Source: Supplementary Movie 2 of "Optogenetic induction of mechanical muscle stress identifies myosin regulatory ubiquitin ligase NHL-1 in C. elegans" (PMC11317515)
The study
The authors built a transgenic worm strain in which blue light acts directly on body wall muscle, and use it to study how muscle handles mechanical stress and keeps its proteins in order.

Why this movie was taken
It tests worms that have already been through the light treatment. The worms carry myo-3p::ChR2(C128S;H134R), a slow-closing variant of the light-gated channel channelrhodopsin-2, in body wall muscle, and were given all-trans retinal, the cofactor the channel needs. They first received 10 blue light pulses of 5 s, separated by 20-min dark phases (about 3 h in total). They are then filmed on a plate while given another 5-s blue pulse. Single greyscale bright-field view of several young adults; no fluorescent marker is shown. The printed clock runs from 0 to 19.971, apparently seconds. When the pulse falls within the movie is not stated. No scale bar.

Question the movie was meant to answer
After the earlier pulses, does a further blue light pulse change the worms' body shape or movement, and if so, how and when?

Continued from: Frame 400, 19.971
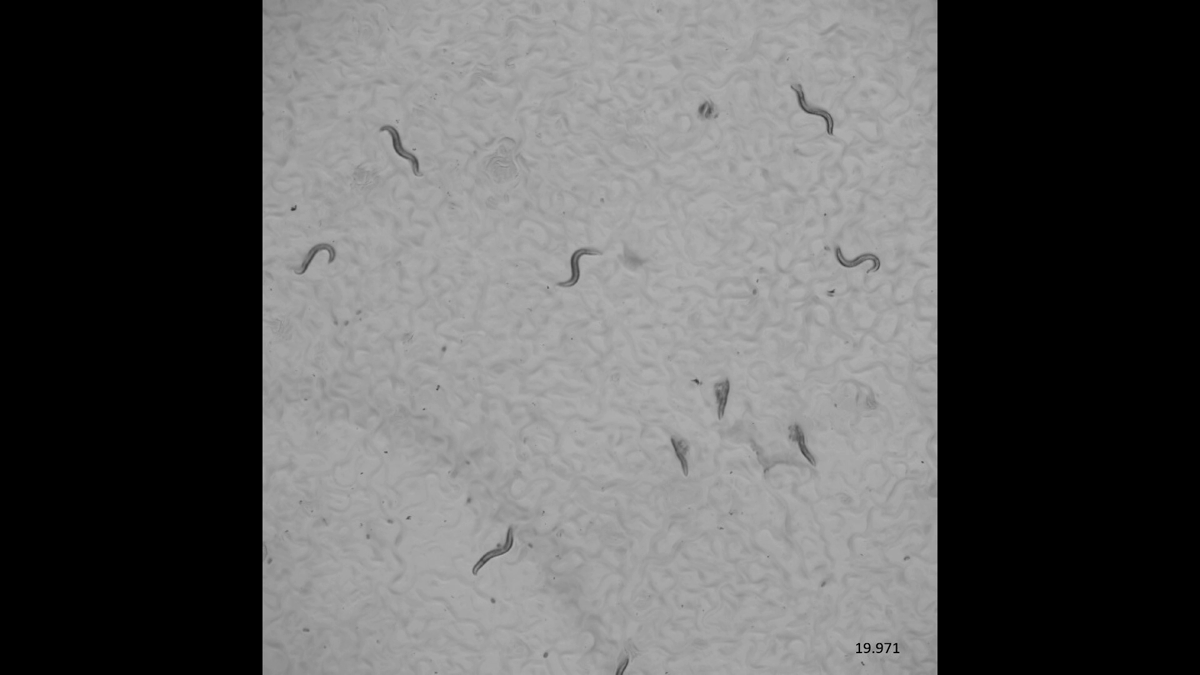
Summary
Motor neurons normally shorten body wall muscle on one side while the other side relaxes, so bends travel along the worm. ChR2 bypasses this pattern by depolarising all the muscle together.

From 0 to 4.5 s each worm moved in its own way, and the left-edge worm crawled clearly. Added light, probably the blue pulse, appeared at about 4.55 s. Shape stayed the same for at least 0.15 s. By 5.6 s most bodies were shortening, and by about 6.5 to 7 s midline length had fallen by roughly 6 to 14% in the five worms that could be measured clearly. Most also thickened. Three stationary bodies, probably worms partly buried in the agar, contracted over the same time. Travelling bends largely stopped.

Directed movement returned by 9.2 s, still under light, most clearly in the central and right-hand worms, but without re-lengthening. The light vanished at about 11.3 s and nothing relaxed. The bodies stayed short to 19.97 s while several worms crawled slowly; the left-edge worm crept backward instead of resuming forward crawling. At about 17.6 s the lowest worm laid an egg.

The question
Answered for the most part. A further pulse shortened the worms within about 1 to 2 s (5.605 and 8.108 s) and reduced propulsion. The shortening outlasted the light for the rest of the movie (13.814 to 19.971 s), as expected for this channel, whose muscle contraction relaxes with a time constant of about 840 s in other work (PMC5794093). Slow crawling returned during the light (9.209 to 11.261 s) and continued unevenly. Muscle after ten pulses therefore still contracts with light, and worms can move slowly while still contracted.

Pale tail tips make the left-edge worm's length uncertain, and only that worm was crawling strongly beforehand. In the companion movie, worms given a single pulse shortened by roughly 14 to 21%, expelled eggs soon after and barely moved until 30 s. The response here looks weaker and less paralysing, but worm size, magnification and light duration differ between the movies, and neither shows worms without retinal.

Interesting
1. Worms crawled while their bodies stayed shortened. The channel may hold muscle at partial force, leaving motor neurons room to add more on one side. The shortening and crawling are clear; the mechanism is a guess. Calcium imaging of dorsal and ventral muscle during crawling would test it.

2. Movement returned here but not in the companion movie. Part of the channel pool may have become inactive: in other work this variant's contraction fell by 19% by the third pulse at 15-min intervals (PMC5794093). Fatigued or adapted muscle is another possibility. Confidence is low across two movies. Record currents and body length in the same strain after one and ten pulses.

3. The left-edge worm switched from forward crawling to a slow backward creep, and the lowest worm laid an egg about 13 s after light-on. Held contraction could alter wave direction and raise internal pressure, or both could be spontaneous. Count reversals and eggs in many worms with and without retinal.

